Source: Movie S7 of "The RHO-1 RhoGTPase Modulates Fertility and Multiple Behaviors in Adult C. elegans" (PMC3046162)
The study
The authors use inducible transgenes to raise or lower RHO-1 signalling in C. elegans after development is complete, and examine adult behaviour and reproduction.

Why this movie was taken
It is part of a set of ovulation recordings comparing genotypes and treatments. It shows an adult hermaphrodite carrying hsRHO-1(G14V) (nzIs1), a constitutively active RHO-1 under a heat shock promoter, after heat shock at 33°C (standard protocol: two 60 min rounds). The animal was paralysed with tricaine and tetramisole and mounted on an agarose pad. Single greyscale view, apparently transmitted light, 40x objective; no fluorescent marker is described for this recording. The methods give one image every 3 s for 45 min; the file has about 482 distinct frames, so the actual frame interval or span covered is unsure. No clock or scale bar is visible in the supplied frames. Recovery time before filming is not stated for this movie.

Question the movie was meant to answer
How do the oocytes, the gonadal sheath cells and the spermatheca behave during the recording, and does ovulation take place?

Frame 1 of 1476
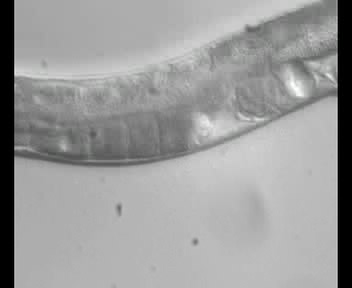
The proximal gonad of this hermaphrodite works as a small assembly line. Oocytes grow in single file, wrapped by contractile myoepithelial sheath cells, and the oldest waits against the spermatheca, the sperm-storing chamber. Normally, sperm signals trigger oocyte maturation and strengthen sheath contractions, while IP3-driven calcium release supports contraction. The distal spermatheca then dilates, the sheath pulls it over the oocyte, and the fertilised egg passes into the uterus. RhoA signalling, largely through Rho kinase and myosin, helps set tension in these tissues. Constitutively active RHO-1, induced only in the adult, therefore tests whether excess signalling upsets this timed contraction and relaxation. Because heat shock drives it broadly, germline, sheath or spermatheca could each be affected.

At the start, the gonad holds several box-shaped oocytes pressed flat against one another along the ventral side, below the granular intestine. The most proximal abuts a bright, irregular region that is probably the spermatheca and the adjoining uterine space. No oocyte is visibly passing through it. Beyond lies a rounded body, probably an embryo in the uterus, which would mean that at least one earlier ovulation succeeded, possibly before heat shock. Bright gaps beside it suggest a sparsely filled uterus. Maturation stage and sheath activity cannot be judged from one frame.

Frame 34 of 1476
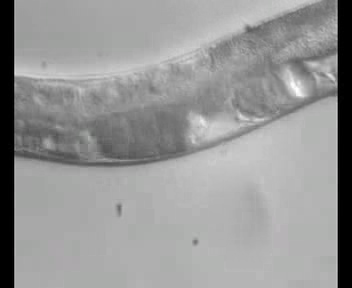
The sheath is probably contracting in pulses and squeezing the oocyte file lengthwise, but it is not delivering an oocyte. At the distal end of the file, a thin bright cleft opens, closes almost completely, then reopens and widens into a clear gap, so one pulse follows another within about 20 s at the stated rate. Meanwhile the oocytes become a shorter, more rounded block, while the end against the spermatheca barely moves and even draws back slightly. The distal side therefore yields, as expected if myosin-driven sheath tension pulls the cells together against a spermatheca that has not dilated. High RHO-1 activity could favour this, but wild-type sheath also contracts rhythmically, so these frames alone cannot assign the cause.

The gap is probably fluid-filled space, although some tissue could have shifted out of focus. The gap opens and shuts at the same place each time, between the file and its distal neighbour, so the squeeze acts on a consistent group of cells. The presumed embryo stays put.

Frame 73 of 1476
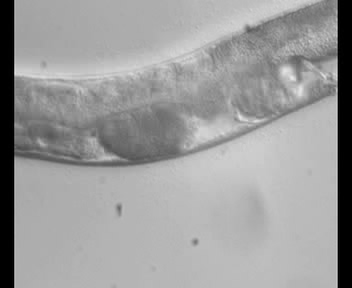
The sheath still seems to be squeezing the oocytes into a tighter mass without moving them forward. The distal end loosens briefly, then pulls in again. After that its ventral corner lifts off the body wall while the proximal oocyte bulges dorsally, turning a flat-sided file into an oval. The proximal face stays at the spermathecal border, so the force is reshaping cells rather than ovulating one. Curved boundaries inside the mass show that it still holds several oocytes.

Rounding that lasts across successive frames hints at sustained tension rather than separate twitches, as excess RHO-1 acting through myosin might produce. Maturation also rounds an oocyte, but here the whole group changes shape, which fits external squeezing better. The bright spermathecal region becomes duller and more granular, perhaps from cells or fluid being displaced there; it does not open.

Near the end, the bright space beyond the embryo abruptly splits in two, probably because uterine or vulval muscle contracted. The embryo itself hardly moves.

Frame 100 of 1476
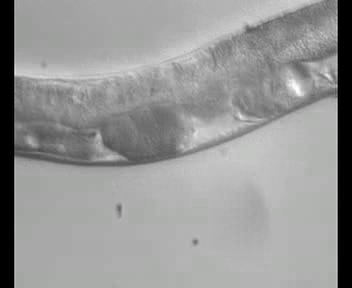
The sheath still appears to hold the oocytes under tension without ovulating them. The file stays compact, and its ventral distal corner is drawn up further, widening the wedge of probable fluid beside the body wall. Curved oocyte boundaries become clearer, while the proximal face flattens slightly by the end but stays at the spermathecal border. No oocyte enters and the spermatheca shows no dilation, so tension is being borne by deforming cells. Persistent contraction from active RHO-1, an unyielding spermatheca, or both would fit; shape alone cannot separate them. Distal to the gap, tissue and bright inclusions shift, probably because the connected sheath or gonad wall is being pulled.

Beyond the embryo, the divided bright space quickly becomes one narrow streak, then stays compact and brightens as the nearby ventral wall flattens. Uterine or vulval muscle probably changed tone abruptly and then held, although refocusing may add to the brightness. The embryo is not expelled.

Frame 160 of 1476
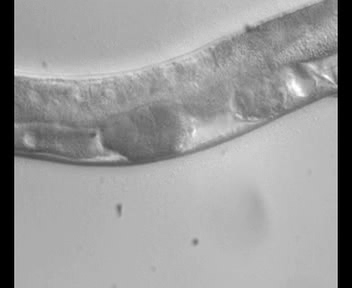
The gonad has settled into a stalled, apparently tense state: the oocytes stay packed together, with neither a clear relaxation of the sheath nor an ovulation. The cleft and the lifted ventral corner persist, while the proximal face remains at an unopened spermathecal border. If the stated 3 s interval applies, this hold lasts roughly a minute, and no twitch like those at the start interrupts it. Normal basal sheath contractions are brief and rhythmic, so sustained RHO-1-driven myosin tension is a plausible explanation. A passively deformed mass that cannot spring back would look similar.

Distal to the cleft, a thin bright layer spreads slowly along the ventral body wall, probably as fluid seeps beneath tissue that is being lifted slightly. A rounded clear structure there becomes better defined and drifts slowly distally; it may be a nucleus or a fluid pocket, and focus could contribute. The presumed embryo remains in place, and the bright uterine space beyond it broadens only slightly, giving no sign of expulsion.

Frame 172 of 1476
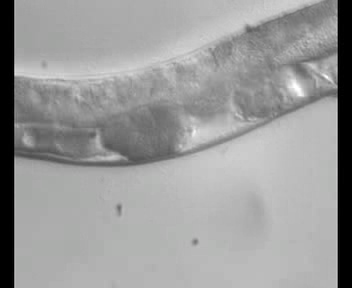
The stalled state simply continues: the sheath neither visibly tightens nor relaxes around the oocytes, and the spermatheca admits none. The oocyte mass keeps its oval outline, the distal cleft and ventral wedge keep their width, and the proximal face stays at the same border. The presumed embryo and the uterine space beyond it also hold still. Oocyte boundaries and the rounded clear structure look less distinct by the end, but the whole image softens at once, so this is not evidence of maturation or nuclear breakdown.

At the stated 3 s interval, this covers only about 12 s. In wild-type animals, basal sheath contractions recur roughly every 5 to 6 s, so one or two would be expected in that time. Their apparent absence modestly supports a sheath that is locked in contraction, probably through RHO-1-driven myosin activity, though a quiescent sheath around already deformed oocytes would look the same.

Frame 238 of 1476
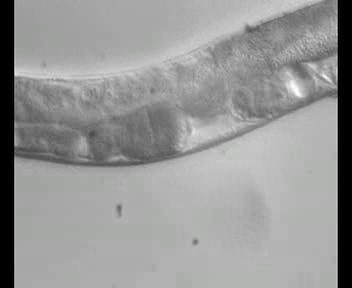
The stall ends not with an ovulation but with the oocyte mass giving way distally, probably because the sheath relaxes there or its squeezing drives oocyte material backward. For the first half of the interval little moves except a slow distal drift of the tissue beyond the cleft. Then, within about 10 s at the stated rate, grainy cytoplasm-like material fills the cleft and most of the ventral wedge, leaving a small clear pocket where it meets the main mass. The remaining bright gap and the rounded clear structure keep moving distally, so tissue is actually being displaced, though some of the new material could also have come into focus.

The extension is narrower than the oocytes, so it could be a deformed distal oocyte or displaced cytoplasm. A straight boundary also sharpens within the main mass, showing that at least two cells remain separate there. The proximal face draws back very slightly and the spermatheca remains closed. This weakens my earlier suggestion of a sheath locked in contraction: the hold was temporary, and it ended in a sudden release.

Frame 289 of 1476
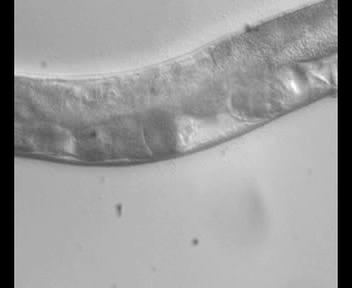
The oocyte file is relaxing back toward its box-like, flat-sided shape, probably because sheath squeezing has eased and the deformed cells are spreading along the gonad again. Over roughly 50 s at the stated rate, the narrow distal extension thickens until it nearly matches its neighbours. It closes the ventral pocket to a thin streak along the body wall and pushes the remaining bright gap steadily further distally, while the proximal mass loses its dorsal bulge. This slow recovery argues further against a permanently locked sheath.

A boundary appears between the extension and the next cell, and a pale area lies within it. The extension is therefore more likely an intact oocyte than the displaced cytoplasm I considered earlier. A faint round pale patch also becomes visible in the most proximal oocyte; it could be its nucleus, which would mean that this cell has not yet matured.

The most proximal boundary bows distally, suggesting that pressure or surface tension differs between those oocytes. Their proximal face flattens but does not advance, and the spermatheca stays closed, so relaxation has not led to ovulation.

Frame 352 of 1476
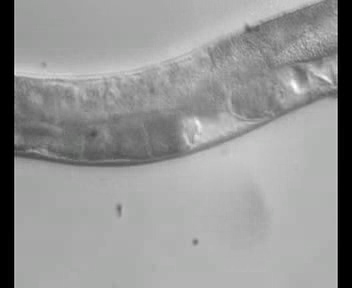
The oocyte file completes its recovery by rejoining the tissue distal to it, probably because sheath tension there has eased enough for the separated surfaces to meet. For most of this interval, roughly a minute at the stated rate, the distal gap persists and creeps further distally while the rounded edge of the tissue behind it grows clearer. Then, within about 10 s, the gap vanishes and a faint boundary runs where it had been. A quick distal pull or a focal shift could contribute. The clear pocket disappears with the gap, which favours displaced fluid over a nucleus.

The bowed boundary between the proximal oocytes straightens, so pressure across it has probably evened out. On the way it begins to jitter from one image to the next, as if brief sheath contractions are returning after the long hold. Their proximal face edges slightly toward the spermatheca, and the bright region ahead becomes narrower and more compact, as though pushed or contracting. It does not open to admit an oocyte, so this small advance looks like spreading of the file, not ovulation.

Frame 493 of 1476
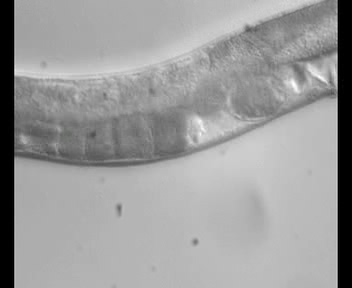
The sheath has switched from one long hold to repeated brief contractions, which squeeze the oocyte file over and over without ovulating it. At least seven twitches deform the distal oocytes in about 140 s at the stated rate, roughly three a minute, and images 3 s apart could miss more. In each, the distal cells bulge or shift, a bright sliver often opens along the ventral wall below them, and the box-like shape returns within one or two images. At rest the file shows at least four box-shaped oocytes. The tissue I described behind the earlier gap now looks like another oocyte, so the long squeeze had probably parted two neighbours. Rapid contraction and relaxation show that the sheath is not locked despite active RHO-1, and these events look much more like ordinary basal contractions than the earlier hold did.

The force is taken up mainly by the distal cells. The proximal face creeps forward over the interval, probably as the relaxed file lengthens, and nudges the bright border, but the spermatheca does not open. A pale round area remains faintly visible in the most proximal oocyte, so there is no sign that it has matured. The presumed embryo stays in place, its outline clearer probably through focus.

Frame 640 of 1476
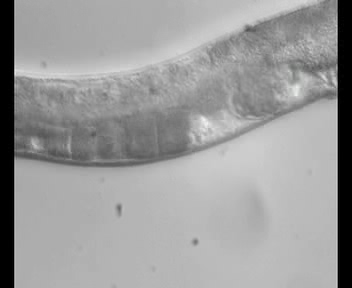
The sheath keeps twitching, compressing the oocyte file from its distal end again and again without producing ovulation. About eleven brief contractions are detectable in roughly two and a half minutes at the stated rate, or four to five a minute, each shifting the distal boundaries and recovering within a few seconds. The distal oocytes deform most, while the proximal face holds still until a slight advance at the very end. Force is therefore absorbed along the file, and the spermatheca still admits no oocyte. Between twitches the distal boundary creeps slowly toward the spermatheca, so the file also becomes slightly more compact. This brisk rhythm suggests that the contraction machinery works, and that what is missing is either a mature oocyte or a spermatheca that yields.

In the last few seconds, the long-stable bright folds beyond the embryo abruptly shorten and rearrange between two successive images, and the intestinal edge drops toward the ventral wall. Uterine or vulval muscle probably contracted again, despite the paralytic. The embryo stays in place, so this was not egg laying. The proximal oocyte face moves forward in the same step, so the uterine contraction probably pulled the gonad along; this is not evidence of a sheath push.

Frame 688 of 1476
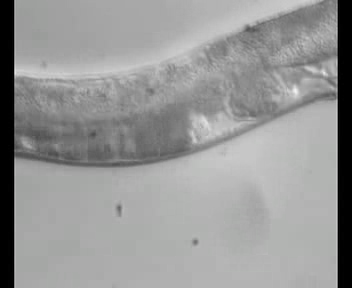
The sheath goes on twitching and still fails to ovulate an oocyte. Midway through this interval (about 50 s at the stated rate), two contractions follow within about 10 s. In the first, a ventral bright wedge opens beneath the distal cells. In the second, the proximal oocytes draw into a compact block and the wedge lies closer to the spermatheca, so the sheath can constrict at different levels along the file. Each time the wedge closes and the boundaries return within about 3 s. The proximal face stays put throughout, so the spermathecal end is still not yielding. Such quick contraction and release resembles the other brief twitches, not the early long hold, and shows that the sheath can relax promptly despite active RHO-1.

The distal bright boundary disappears during the squeezes, returns, then fades again at the end as a bright inclusion shifts distally. Another twitch may be starting.

The uterine space beyond the embryo reopens early, within about 15 s, and stays open, so the last muscle contraction was probably brief. The embryo remains in place.

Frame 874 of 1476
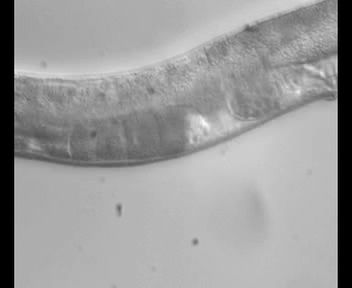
The sheath keeps contracting briefly and often, so the oocyte file is never at rest for long, yet no oocyte enters the spermatheca. In this interval of roughly three minutes at the stated rate, about fourteen twitches can be counted, four to five a minute. Each tilts or hides the oocyte boundaries, sometimes opens a bright wedge beside a distal oocyte, and is over within a few seconds. Between them, straight boundaries separate at least four box-shaped oocytes. The twitches become weaker in the second half, especially among the proximal cells, so the drive to the sheath may be fading or the tissue stiffening. The bright inclusion distal to the file swings back and forth with them, which fits a sheath pulling on the whole proximal arm.

The proximal face stays at the border, drawing back slightly by the end, and the spermatheca stays closed. In wild type, a gonad arm ovulates about every 20 minutes (PMC6473838). With about 15 minutes recorded at the stated rate, the lack of ovulation alone does not yet show a defect.

Beyond the embryo, tissue folds fill much of the reopened uterine space by the end, probably from changing uterine or vulval muscle tone; no egg is laid.

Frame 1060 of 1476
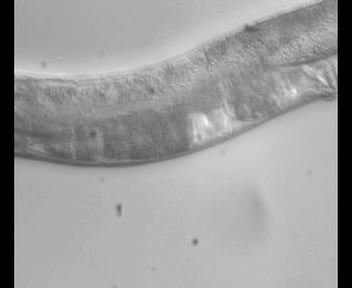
The sheath still twitches, but more weakly, so the oocytes keep their places in the file rather than entering the spermatheca. Seven to ten contractions are detectable in about three minutes at the stated rate, two to three a minute, compared with four to five before. Most only blur or nudge the oocyte boundaries, although one near the two-minute mark opens bright slivers along the ventral wall and hides several boundaries for about 10 s before they return. The sheath is therefore less active, not silent.

The most proximal oocyte keeps a round pale area in its middle throughout, about where a nucleus should lie. If it is the nucleus, this oocyte has not matured, which would explain why weak contractions are not followed by ovulation.

The bright region ahead of the oocytes gradually resolves into two lobes, probably as spermathecal or uterine cells shift or relax around the lumen. The presumed embryo keeps its curved double border, which fits an eggshell and supports an earlier ovulation. The proximal oocyte face stays within a pixel or two of its place, and the spermatheca still admits no oocyte.

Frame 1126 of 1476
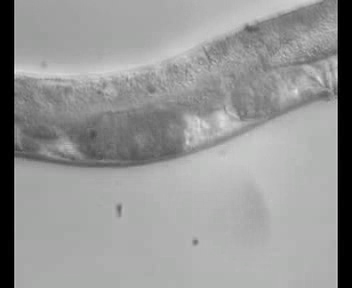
The sheath has probably begun another long squeeze, ending the run of brief twitches, but again it shortens the oocyte file rather than ovulating. Over about the first 20 s at the stated rate, the distal boundary blurs, neighbouring walls tilt and a rounded cell edge appears further back. During roughly the last 30 s, a bright, probably fluid-filled wedge opens distal to the file, parting it from its neighbour much as in the first squeeze. The edge of this wedge moves steadily toward the spermatheca, as if a band of constriction were advancing along the sheath. The remaining cells thicken dorsally into a smooth oval.

The proximal face draws back slightly from the spermatheca. The file is therefore being gathered in place from both ends, with no net push forward. Recurrent squeezing without spermathecal dilation fits poor coordination under active RHO-1, but contraction with no mature oocyte would fit too. Pale round areas persist in the proximal cells, favouring intact nuclei.

The embryo's curved border stays at the same site.

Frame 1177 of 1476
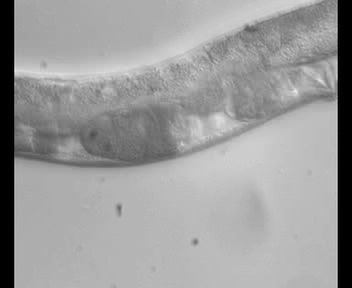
The sheath keeps tightening around the oocyte file and again gathers it in place instead of ovulating. Over roughly 50 s at the stated rate, the distal oocyte rounds into a smooth dome. During about the last 25 s, a thin fluid-like wedge extends under it along the ventral wall, while its distal neighbour stays behind across a clearer gap. At first the distal edge still flickers between images; then the flicker dies away, as if separate twitches had fused into one sustained contraction.

Much of the shortening now comes from the proximal end, whose face gradually draws back. Pale granular material occupies the space it leaves, perhaps spermathecal tissue drawn along with the sheath, but it does not open around an oocyte. Short streaks along the dorsal edge of the mass may be gonad wall buckling as it shortens. This slow, sustained squeeze resembles the first one, so prolonged contraction recurs, as excess RHO-1 might favour. The embryo stays put.

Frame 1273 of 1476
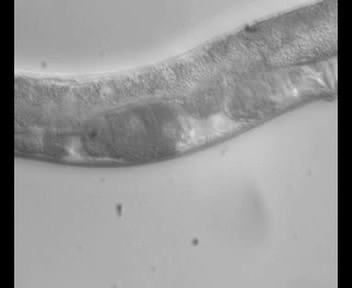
The sheath probably holds its latest squeeze with little change, while the parted distal oocyte slowly approaches the block; again nothing is ovulated. Over roughly 95 s at the stated rate, the distal neighbour creeps toward the domed oocyte, narrowing the fluid-like gap between them to a small bright pocket, while the ventral wedge thins to a streak. The dome hardly moves and the mass stays oval. No brief twitch interrupts the hold, in contrast to the several a minute seen before it. The neighbour may be moving up because tension there is easing, or because the same contraction is drawing it in; the unchanged block favours the second. As in the first hold, sustained tension has replaced rhythmic contraction, as active RHO-1 might favour.

The proximal face stops drawing back, but the spermatheca stays closed and the embryo stays put. Pale patches appear and persist in the proximal mass, including one near that face. They are probably intact oocyte nuclei coming into focus, which would argue against maturation, although the patch at the face might instead be an indentation.

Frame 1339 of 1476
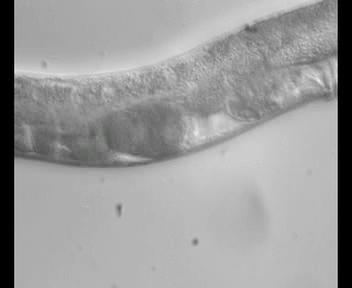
The sheath squeeze eases or shifts abruptly, probably freeing the domed oocyte to spread distally while the more proximal oocytes remain compressed. For about 55 s at the stated rate, the dome holds firm and the fluid-like gap behind it even widens slightly. Then, within about 10 s, oocyte-like material fills most of that gap. The compact block now ends about one oocyte nearer the spermatheca, with a bright wedge opening beneath its new distal edge. The distal oocyte has therefore probably slipped out of the block, as a sheath constriction moving toward the spermatheca could cause; the first long hold ended with a similar sudden filling of the cleft. Slow hold and fast release thus recur.

The proximal face edges slightly forward, but the spermatheca stays closed. Before the release, the pale patch near that face becomes distinctly rounded, favouring an intact nucleus over an indentation. A second one lies in the next oocyte. If so, the most proximal oocyte has not matured, which alone could explain the absence of ovulation. The embryo stays in place.

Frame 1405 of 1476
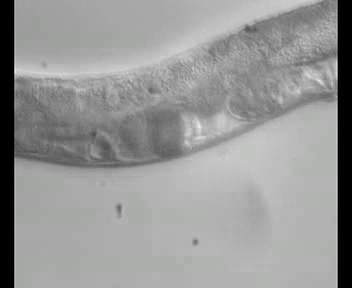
The sheath holds its grip on the proximal oocytes for about 45 s at the stated rate, then probably lets go over about 20 s, again without ovulating them. During the hold, the bright wedge and sloping distal edge of the block barely change. Then the wedge thins to a streak, the oval flattens, and a boundary separates a box-shaped proximal oocyte from a paler neighbour. A small, thin-walled compartment appears just distal to them and persists. It could be fluid trapped beneath folded gonad wall or a pinched piece of oocyte.

The proximal face stays put and the spermatheca stays closed. The pale patch near that face stays visible through the hold and only becomes faint as the cells flatten, so reshaping or focus explains its fading better than nuclear breakdown. The most proximal oocyte therefore still shows no sign of maturing, even after minutes of squeezing. A thin dark line now runs along the dorsal side of the distal tissue; it may be gonad wall left slack by the squeeze.

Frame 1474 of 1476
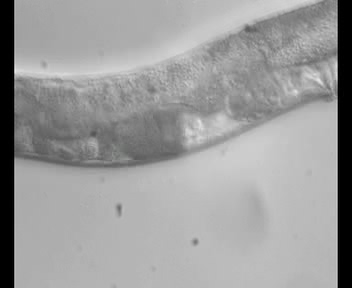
The sheath probably gives one more short squeeze and eases, so the recording ends with the oocytes still in the gonad. Over roughly 70 s at the stated rate, the small distal compartment flattens as the oocyte file spreads, then reopens as a bright triangular wedge while the proximal block regains a sloping distal edge. By the end oocyte-like material has moved back over much of it. Because the compartment changes with each squeeze, it is more likely fluid between folds of gonad wall than an oocyte fragment.

The proximal face barely moves, and the spermathecal region changes texture without opening. The round pale patch is again discernible in the most proximal oocyte, so its nucleus has probably stayed intact. No oocyte is ovulated in about 24 minutes at the stated rate, little more than one wild-type cycle, so this animal alone shows no clear delay. The sheath contracts repeatedly, so total sheath paralysis is unlikely. Prolonged squeezes fit excess RHO-1, but an oocyte that never matured is now the simplest reason for the failure; weak coordination or a closed spermatheca could add to it. Controls must exclude heat, anaesthetic and strain effects, because the authors report no ovulation in this strain without heat shock either.

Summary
In this hermaphrodite, contractile sheath cells wrap a file of oocytes and normally pull the dilating spermatheca over the mature one. Active RHO-1 probably raises myosin tension in these tissues. At 3 s per distinct image the film spans about 24 min; times nearly double if it lasts 45 min.

The sheath works in two modes. The film opens with a few pulses, and by about 1 min the oocytes are squeezed into an oval that is held, without twitching, until roughly 3.7 min. One distal oocyte is then released within about 10 s, and the file flattens by 6 min. From 6 to 18 min the file is twitched repeatedly, three to five times a minute at first, then more weakly after about 13 min; each twitch recovers within seconds. A second long squeeze builds from about 18 min, is again held without twitching, partly releases within about 10 s near 22 min, and the film ends in another deformation. The file shortens in place, and during the long squeezes its proximal face draws back. The spermathecal region never visibly dilates, and the presumed embryo stays put. The sheath itself is not resolved, so its activity is inferred from oocyte shape.

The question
Partly. No ovulation is visible: the most proximal oocyte stays outside the presumed spermatheca in frames 1, 172, 640, 1126 and 1474. The oocytes are held deformed in frames 172 and 1273 but are box-shaped in frame 640, in the middle of the twitching phase, so the sheath contracts and relaxes. The spermatheca changes texture and outline without opening, though its boundaries are uncertain.

The cause remains open. An immature oocyte is the simplest reading, and poor coordination or a closed spermatheca would also fit. A wild-type arm ovulates about every 20 min (PMC6473838), so one 24 min film does not establish a defect. The authors report that this strain also failed to ovulate during a 45 min recording without heat shock, so leaky expression, strain or mounting effects must be excluded before induced RHO-1 is blamed.

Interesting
1. The sheath alternates between brief twitches and holds lasting two to three minutes in which twitching stops, and each hold ends in a release within about 10 s (near frames 229 and 1339). Twitches may fuse into tonic contraction when myosin stays active. Confident of the alternation, not of the cause. Test: image calcium and myosin in the sheath, inhibit Rho kinase, and compare sheath-only with germline-only RHO-1(G14V).

2. The proximal face retracts during long squeezes, and bright granular material follows it (frames 172, 1177). The sheath may still pull on a spermatheca that will not open. Confident of the retraction, less of the tissue's identity. Test: mark spermathecal actin and sheath membranes, and measure distal valve opening.

3. A round pale patch is visible in the most proximal oocyte from about frame 289, clearest near frame 1330, and is still discernible at the end. It is probably an intact nucleus, so the block could lie in maturation. Moderate confidence, because nothing labels the nucleus. Test: label histone and nuclear envelope, and check sperm number and MSP signalling.

